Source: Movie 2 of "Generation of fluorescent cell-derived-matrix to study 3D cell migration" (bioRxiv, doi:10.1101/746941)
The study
The authors describe a protocol for making thin, soft 3D matrices. Fibroblasts are cultured on gelatin-coated glass for 8-9 days with ascorbic acid, then lysed, leaving the matrix they secreted (cell-derived matrix, CDM). Fresh cells are plated in it to study their behaviour and their effect on the matrix.

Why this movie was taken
It is one of a series in which different cell types are filmed in the CDM; this one shows NIH3T3 mouse fibroblasts, the cell type also used to make the matrix. Cells are plated at low density and left with the CDM for at least 2 h at 37°C before filming. The movie is a single greyscale transmitted-light panel (it looks like phase contrast; the caption does not say), with no fluorescent marker shown. The printed clock is in hh:mm and runs from 00:00 to 04:35 over 56 frames, so about 5 min per frame. Scale bar 25 µm. The paper does not identify the small dark round objects in the background.

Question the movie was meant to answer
How does an NIH3T3 fibroblast behave in this matrix over several hours, in position and in shape?

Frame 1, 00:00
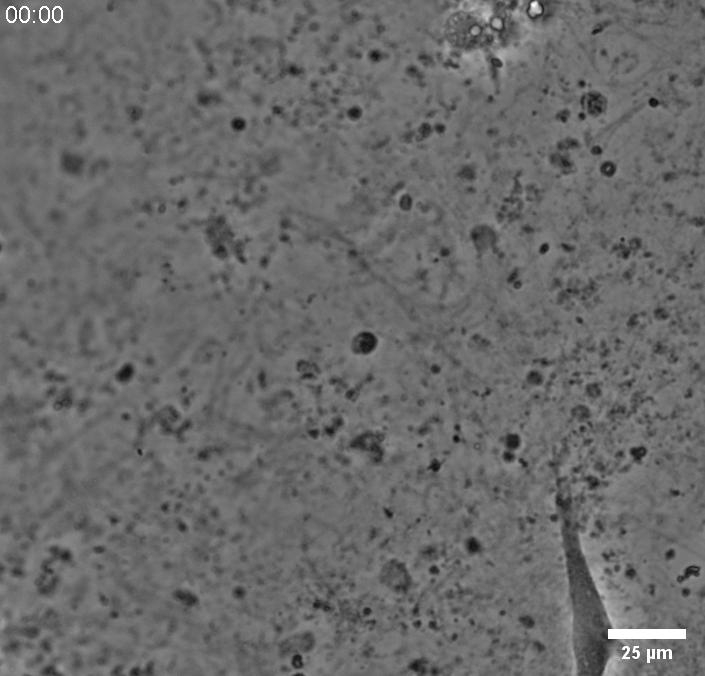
The fibroblast here sits in a matrix that other fibroblasts built: the earlier cells secreted and assembled it over 8-9 days, with ascorbic acid supporting collagen maturation, and were then lysed away. From other work, such matrices are rich in fibronectin and collagen fibres. A fibroblast grips these through integrins, pushes out protrusions by actin polymerisation, and uses actomyosin contraction to pull its body forward and free its rear. Soft, fibrous surroundings often favour a narrow spindle with few, thin protrusions rather than the broad lamella seen on glass. The movie asks whether this cell travels, turns or changes shape over about four and a half hours.

At the start, after at least 2 h of attachment, the cell is already spread and elongated: its body, cut off by the field edge, tapers over more than 50 µm into a narrow process, so it is adherent and polarised. One frame cannot say whether that process is a leading protrusion or a trailing tail. Faint linear strands in the open area are probably matrix fibre bundles. The scattered dark bodies are unidentified, possibly remnants of lysed cells. At the opposite edge, a granular, vacuolated mass with a short spike may be a second cell, perhaps unhealthy.

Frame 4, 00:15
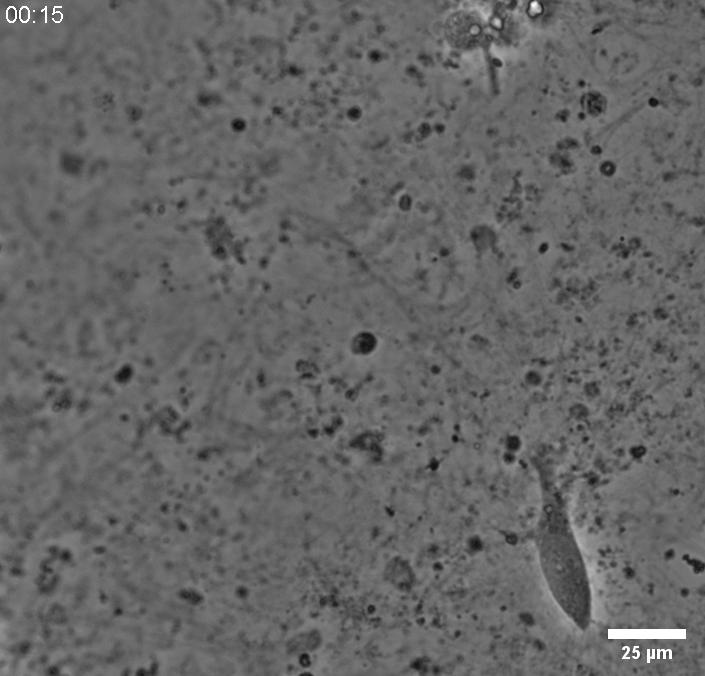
The fibroblast is migrating, and the narrow process left unresolved in the first note is its leading end. The cell moves in the direction the process points, and its rear, hidden at the start, is now fully in view as a short, blunt taper. Its widest part has advanced roughly 25 µm in 15 min, about 1.5 µm/min, brisk for a fibroblast.

The front tip gains far less ground, so the cell mostly draws its body up behind an existing anchor. That fits actomyosin contraction against integrin adhesions at the front, with rear adhesions releasing, though neither is labelled. The rear moves about 12 µm in the last 5 min.

The front also steers. By 00:05 it broadens sideways beside the old thin tip, then narrows again and extends a new process slightly to that side, so actin assembly has probably shifted there. By 00:15 a fine lateral projection appears to touch a dark body on the flank, perhaps a small side adhesion or just adjacent debris.

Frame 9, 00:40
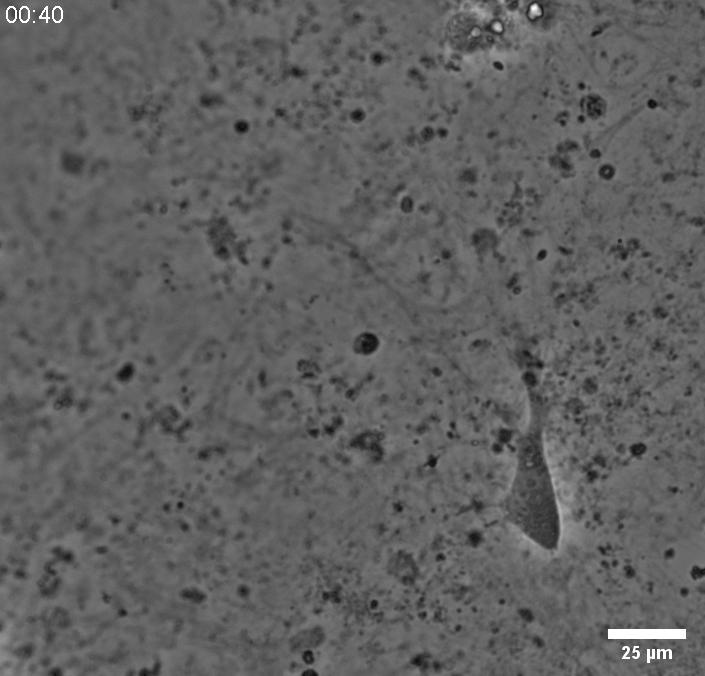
The fibroblast keeps migrating in the same overall direction, but its front and rear now advance in different rhythms. It first forks: by 00:25 and 00:30 one prong leans toward the dark bodies on its flank and another points nearly straight ahead. By 00:35 the straight prong dominates, and by 00:40 it is a single narrow process about 30 µm beyond the 00:15 tip. Actin-driven prongs probably compete, with the better-anchored one winning.

The rear creeps about 9 µm in 20 min, drawing out a thin tail at 00:25, then jumps roughly 17 µm in the last 5 min. This leaves the cell shorter and wider behind, which suggests sudden release of rear adhesions under actomyosin tension.

The flank also probes sideways: its projection vanishes by 00:20, returns as a broad triangle at 00:30 and shrinks again. The dark body seen at its end at 00:15 vanished with it, so it was probably part of the projection rather than debris.

The granular mass loses its spike by 00:30, perhaps by retraction.

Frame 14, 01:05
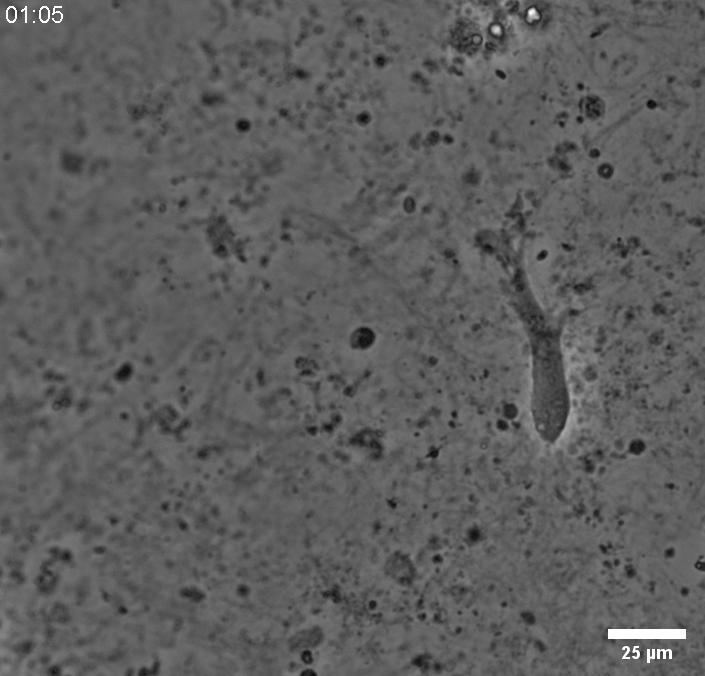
The fibroblast goes through another cycle of branching at the front, stretching and rear release. At 00:45 and 00:50 its single process gives way to several thin prongs, while the broad flank triangle disappears. By 00:55 the flank prong is gone and the forward one, angled slightly aside, becomes a thick trunk; a shrinking side spike remains opposite. The other prongs probably anchored less well. The exact tip is uncertain, because the forked end overlaps dark patches already present at 00:40.

The rear slows and draws out a thin tail from 00:50 to 01:00, stretching the cell to nearly 90 µm. It then jumps about 20 µm in 5 min, leaving a blunt back. This repeats the earlier pattern and strengthens the case for rear adhesions yielding under contraction.

A small clump beside the cell drifts roughly 7 µm forward while debris farther away stays put, so the cell is perhaps pulling the matrix or dragging attached material.

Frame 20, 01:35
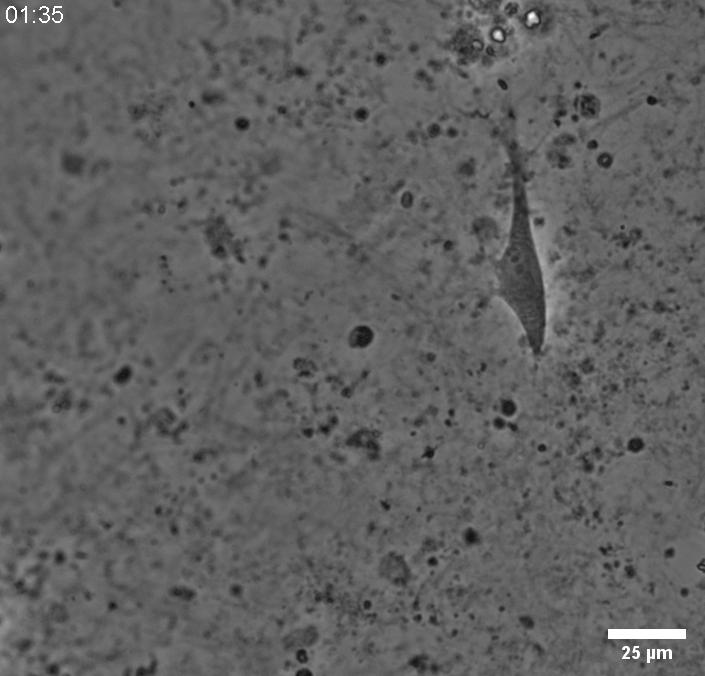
The fibroblast chooses between two leading branches, and its rear now follows almost continuously instead of in jumps. After a ragged fork at 01:10 and 01:15, it extends one branch straight ahead and another obliquely. The oblique branch reaches about 25 µm by 01:30, thin and straight as if under tension, but is gone by 01:35, while the straight branch has thickened into the leading trunk. Weaker adhesion or a fall in actin assembly could explain the loss. A broad bulge appears on that flank, perhaps from retracted cytoplasm or a new protrusion.

The rear advances about 5-6 µm per 5 min until 01:25, draws out a short tail at 01:30, then pulls it in. Rear adhesions probably turn over more evenly here, so sudden release is not the cell's only mode. The opposite flank's spike shrinks to a shoulder that holds nearly still as the rear advances, then smooths by 01:30, consistent with a temporary side anchor.

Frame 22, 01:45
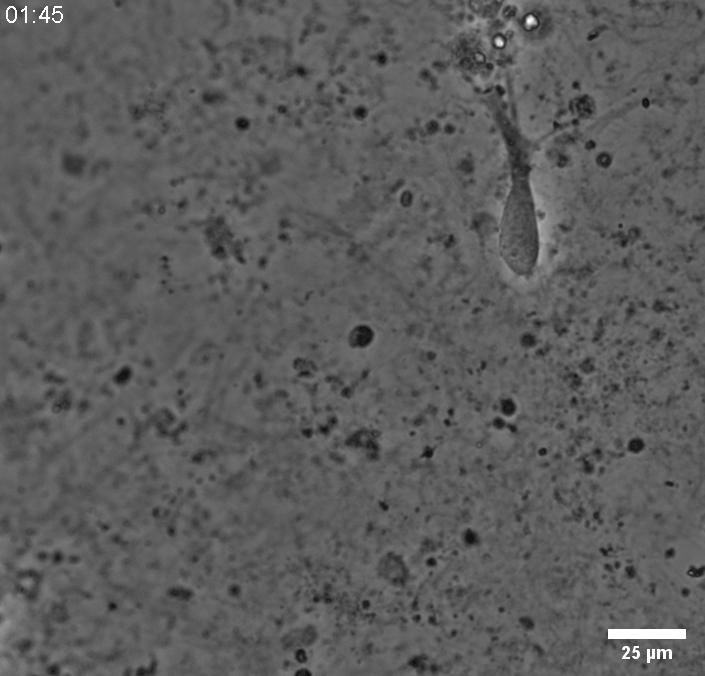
The fibroblast releases its rear again, then rebuilds a forked front. The pointed rear advances about 16 µm in the first 5 min and 9 µm in the next, so the even rear turnover of the last note was brief. The body first widens, with a short point on each flank, then loses the points and becomes a smooth teardrop with a brighter halo. That fits loss of rear and side adhesions, leaving a thicker, partly rounded body held mainly by its front.

The straight trunk gains roughly 10 µm by 01:40. By 01:45 a thicker branch leans toward the granular mass while a thin straight process persists beside it, so actin assembly has probably shifted again.

On the other side, a small nub now meets a strand already faintly present at 01:35, probably a matrix fibre. A dark body at its far end and the granular mass shift about 2 µm toward the cell while distant debris stays put, suggesting that the front is pulling on the matrix, although the mass could be moving itself.

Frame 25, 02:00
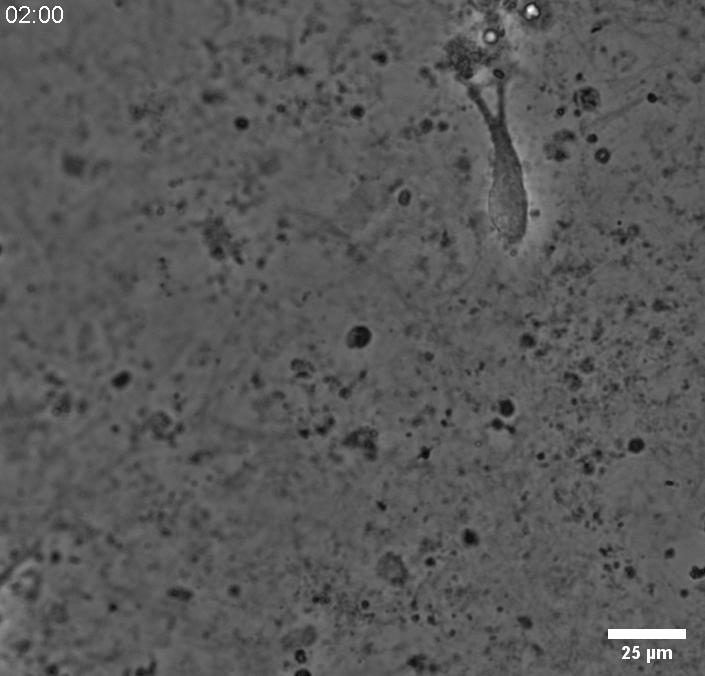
The fibroblast briefly becomes two-ended, then commits again to its original direction. From 01:45 to 01:55 the smooth, rounded rear sends out a process backward, roughly 25-30 µm long including its faint, ragged end, while the body stays almost in place. Because the tip grows away from a closed rear, this is not a tail left behind by an advancing cell; actin assembly probably restarted there after the rear rounded up. By 02:00 the process is gone and the body has advanced about 10 µm, so the front probably held better when the cell contracted.

At the front, dominance first passes to the straight process, then the oblique branch thickens again, leaving two stout arms that reach the granular mass.

The side nub is lost by 01:50, and the dark body at the strand's far end moves about 2.5 µm away from the cell, with nearby debris shifting outward too. The granular mass follows the oblique arm: it springs back about 4 µm as the arm thins by 01:50, then its near side is drawn about 4 µm toward the cell by 02:00, when the arm is thick again. This strengthens the idea that the cell pulls on elastic matrix, which recoils on release, and makes independent movement of the mass less likely.

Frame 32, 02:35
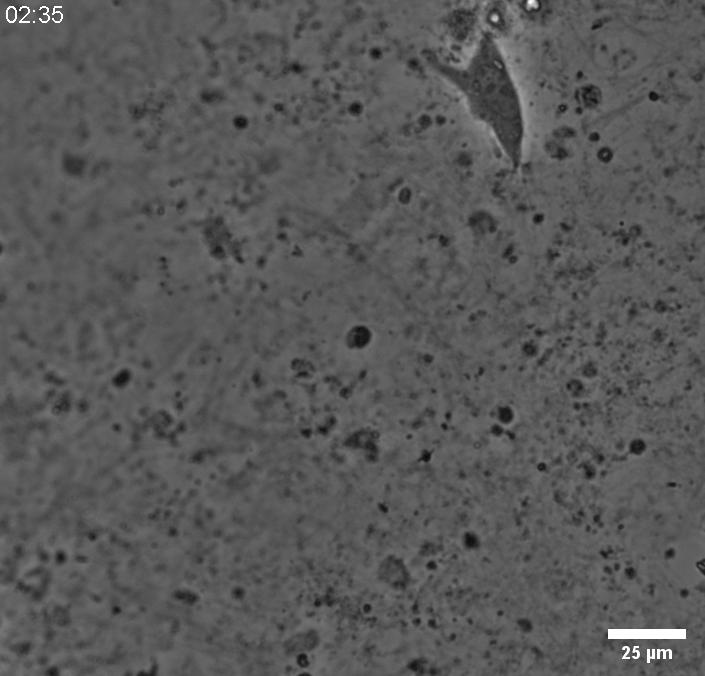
The fibroblast changes from a narrow, fork-fronted migrator into a flatter, triangular cell. By 02:05 the oblique arm is lost and the straight one has thickened. In the same 5 min the granular mass, stretched toward the cell at 02:00, moves about 4 µm away overall and nearly 8 µm on its near side, consistent with elastic recoil once that arm let go.

The blunt rear advances about 7 µm per 5 min until 02:10, slows, stalls from 02:20 to 02:25, then draws into a point and moves about 7 µm by 02:30. By 02:35 its tip has slipped about 4 µm back. Its net advance is roughly 24 µm in 35 min, slower than at the start. Debris behind it is drawn about 1.5 µm toward the cell by 02:30 and springs about 2.5 µm back by 02:35, while distant lateral bodies hold nearly still. The rear is therefore probably still anchored, pulling on matrix and then yielding with it.

The body loses its bright, rounded look by 02:15 and widens from about 9 to 13 µm by 02:30, probably as new adhesions let it spread and thin. A flank spike at 02:25 becomes a stout oblique arm, about 17 µm long by 02:35, beside the main tip. The cell is probably testing a route around the mass, which may obstruct it.

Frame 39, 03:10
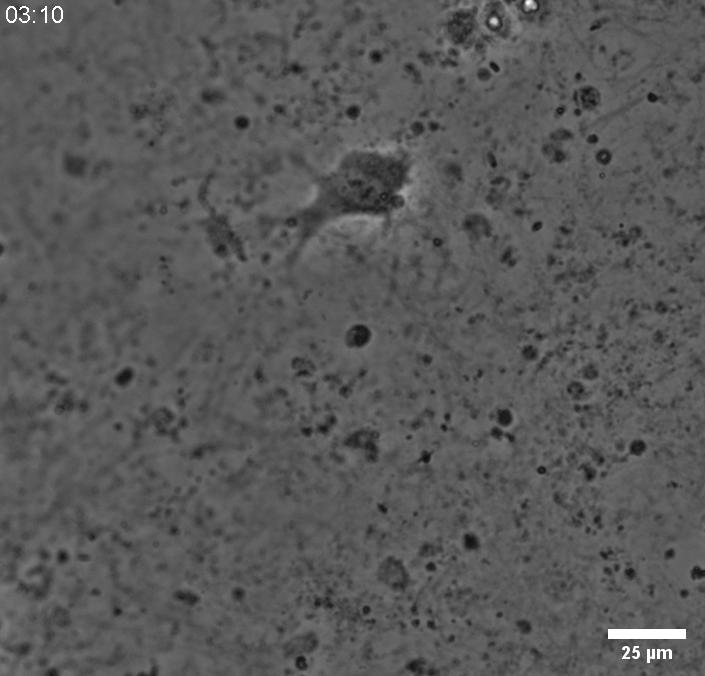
The fibroblast reverses its polarity: it abandons the route past the granular mass and turns by more than 90°. At first both ends explore. At 02:40 the tip against the mass has withdrawn, while the oblique arm gains nearly 20 µm as a fine process and a broad, thin protrusion spreads beside the old rear spike. By 02:45 that spike is gone, two processes grow from the rear end, and the oblique arm carries two fine branches.

The rear end wins. By 02:50 the oblique arm has lost its branches and become a long tail, and the cell is bowed into a crescent, as if contracting between anchors at both ends; actin assembly has probably shifted to the former rear. By 03:00 the tail is gone and the body has moved about 20 µm in 10 min, consistent with release of the new rear. Of the two new processes, the one facing the cell's old path is left as a thin side anchor and is lost by 03:05. Net displacement is about 50 µm in 35 min.

The cell then slows, its body broad and its front splitting into several arms by 03:10. Debris just behind has shifted about 3 µm toward it, and by 02:55-03:00 bodies ahead have moved 1-2 µm toward the approaching cell, suggesting pull on the matrix at both ends.

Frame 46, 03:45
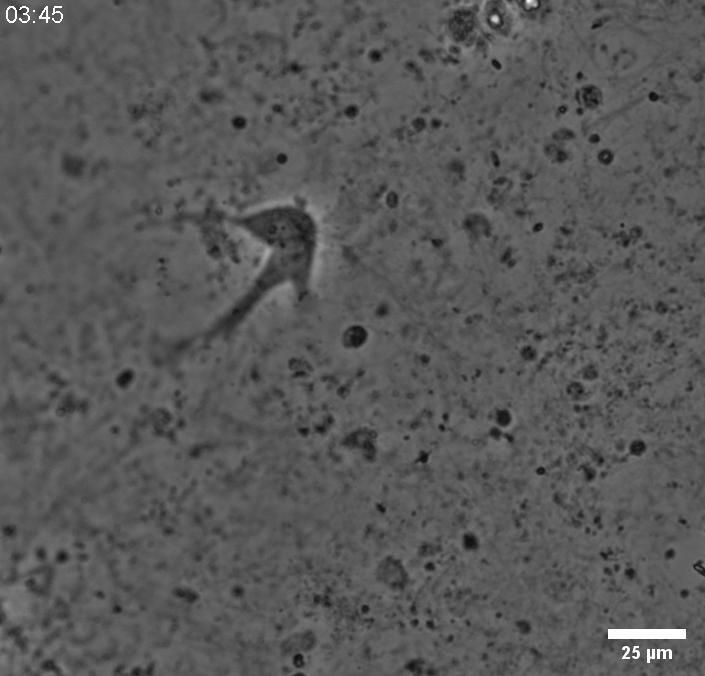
The fibroblast carries its new direction forward but keeps two arms instead of choosing one. By 03:15 the broad body of 03:10 has become a spindle, with a thin arm toward a granular clump ahead and an oblique arm beside it. Both persist to 03:45, unlike most earlier forks, so both are probably well anchored. The oblique tip gains about 30 µm, flaring and narrowing as it explores; a thin extension at 03:30 is gone by 03:35.

At 03:15 a fine process also reaches about 20 µm behind the rear, where none was visible 5 min earlier; it is much shorter by 03:20, so it was probably a brief backward protrusion or a fibre pulled taut. The rear then releases abruptly, advancing 15-20 µm by 03:25 and rounding up, and afterwards creeps. A dark body that overlapped the rear at 03:10 stays nearly in place, so the cell detaches here without dragging it far. Hair-fine strands behind the rear are probably retraction fibres.

By 03:45 the body is bowed between its arms, suggesting tension, and has moved about 30 µm in 35 min. A spike of roughly 12 µm has grown from the rear flank, probably from renewed actin assembly. The arm at the clump now lines up with a long thin strand, either its extension or a matrix fibre.

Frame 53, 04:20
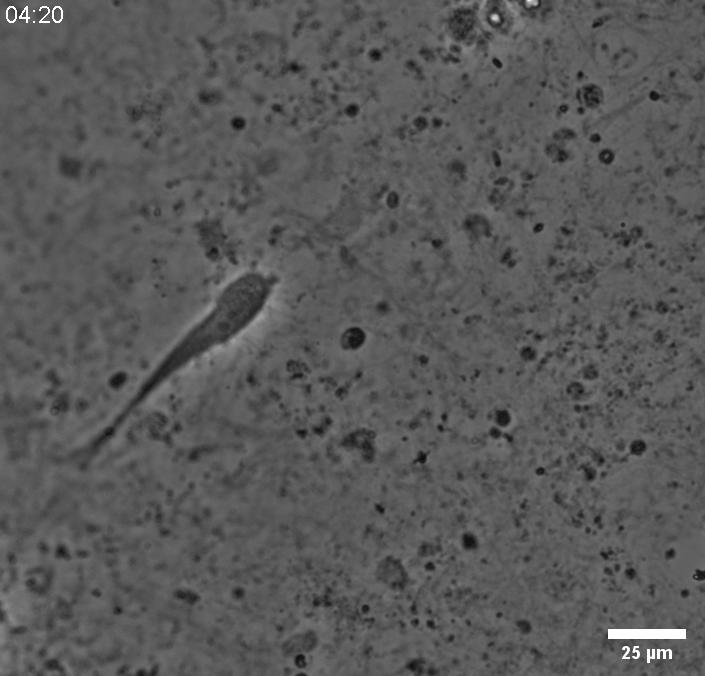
The fibroblast ends its standoff between two arms: the oblique arm becomes the front, and the arm at the granular clump becomes a tail that is pulled in. The rear-flank spike is lost by 03:50. By 03:55 the body has bulged into the oblique arm while the clump arm thins and shortens, and by 04:00 only a lumpy stub remains. Actomyosin tension across the bowed cell probably broke the weaker anchor. The thin strand beyond that arm vanishes too, so it was probably part of the cell rather than a matrix fibre.

The cell then becomes a spindle with a blunt rear. Its front forks around a dark body between 04:00 and 04:15, then keeps one narrow process, about 45 µm beyond the 03:45 tip. The body advances only about 25 µm, so the cell stretches to roughly 85 µm, as it did before earlier rear releases. The dark body ends about 2 µm farther from the cell, perhaps through matrix relaxation or displacement by the passing branch.

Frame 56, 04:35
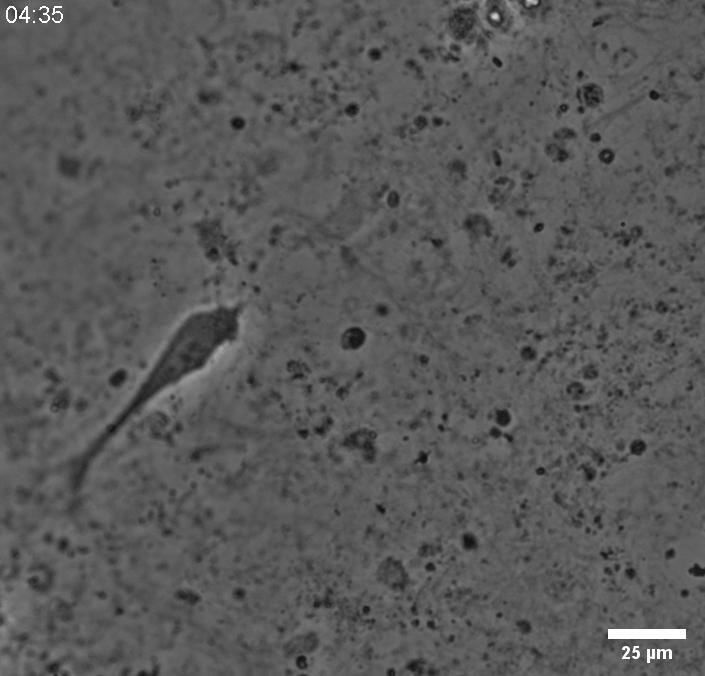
The fibroblast keeps its direction, drawing its body toward the narrow front process without the sudden rear release its stretched shape had suggested. The rear advances about 6 µm, then 5, then 3-4 µm per 5 min, so rear adhesions are probably yielding one after another. The cell stays over 80 µm long because the front also gains roughly 10-15 µm.

The forked tip narrows and fades by 04:25, flares into a small fan at 04:30, then becomes a single thin process bent slightly aside. Actin assembly probably keeps shifting between sites, though the fading could also mean the tip dips out of the focal plane. The back changes from blunt to pointed, then squares off with two short corners by 04:35, as if drawn out by a few remaining anchors. A dark knob on the rear at 04:25 stays behind as the cell moves on: either shed cell material or debris the cell uncovered.

The movie ends with the cell still polarised and migrating.

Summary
A fibroblast moves through fibrous matrix by extending actin-driven processes, anchoring some through integrins and contracting its body toward those that hold. That machinery is known from other work and is unlabelled here. This cell migrated throughout. From 00:00 to 02:00 it advanced about 140 µm in one main direction, repeatedly forking at the front, keeping one branch and releasing its rear. Some rear releases were abrupt (around 00:40, 01:05, 01:40 and later 03:25), others gradual. It briefly became two-ended from 01:45 to 01:55.

Near the granular mass it slowed and widened (02:10-02:35), explored from both ends at 02:40-02:45, then turned by more than 90°, with an arm at its former front becoming a tail. It held two arms from 03:15 to 03:45, then committed to one, and ended as a spindle over 80 µm long at 04:35. Nearby debris shifted toward the cell and sometimes back, consistent with traction on elastic matrix.

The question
This fibroblast is highly motile and plastic in shape. Its body covered at least 260 µm at roughly 1 µm/min, but ended only about 160 µm from its start because it turned. Its commonest form was a spindle with one or two thin leading processes (00:00, 01:05, 02:00, 04:35), interrupted by broad, multi-armed shapes around the turn (02:35, 03:10). The movie answers the question clearly for this cell but only partly for NIH3T3 fibroblasts, because it follows one cell. Without a glass control, a fluorescent matrix or depth information, it cannot show that the matrix causes this behaviour, or that the cell is inside the matrix.

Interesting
1. The matrix seems to deform lastingly. A pair of dark bodies beside the cell's early path moved about 10 µm forward by 01:05 and had recovered only about 3 µm by 04:35; more distant bodies moved less. Partly plastic remodelling is likely, as in collagen gels that cell traction remodels irreversibly (PMC5635002), though direct dragging is possible. Test: fluorescent matrix with embedded beads, then actomyosin inhibition or lysis to measure recoil.

2. The cell turned away after reaching the granular mass. It had first pulled on it: from 01:45 to 02:05 the mass moved toward the cell when the oblique arm was thick and recoiled each time that arm was lost. The turn could be contact inhibition, a physical obstacle or chance; confidence is moderate for the pulling, low for the cause of the turn. Test: score turns at cells, inert beads and open matrix, with a cell-death marker to identify the mass.

3. The thicker branch did not always win: dominance switched between arms, and a persistent two-arm standoff ended with one arm becoming the tail. Adhesion strength and tension may decide; confidence is moderate for the switching, low for the cause. Test: image labelled actin and paxillin, then cut one arm by laser.

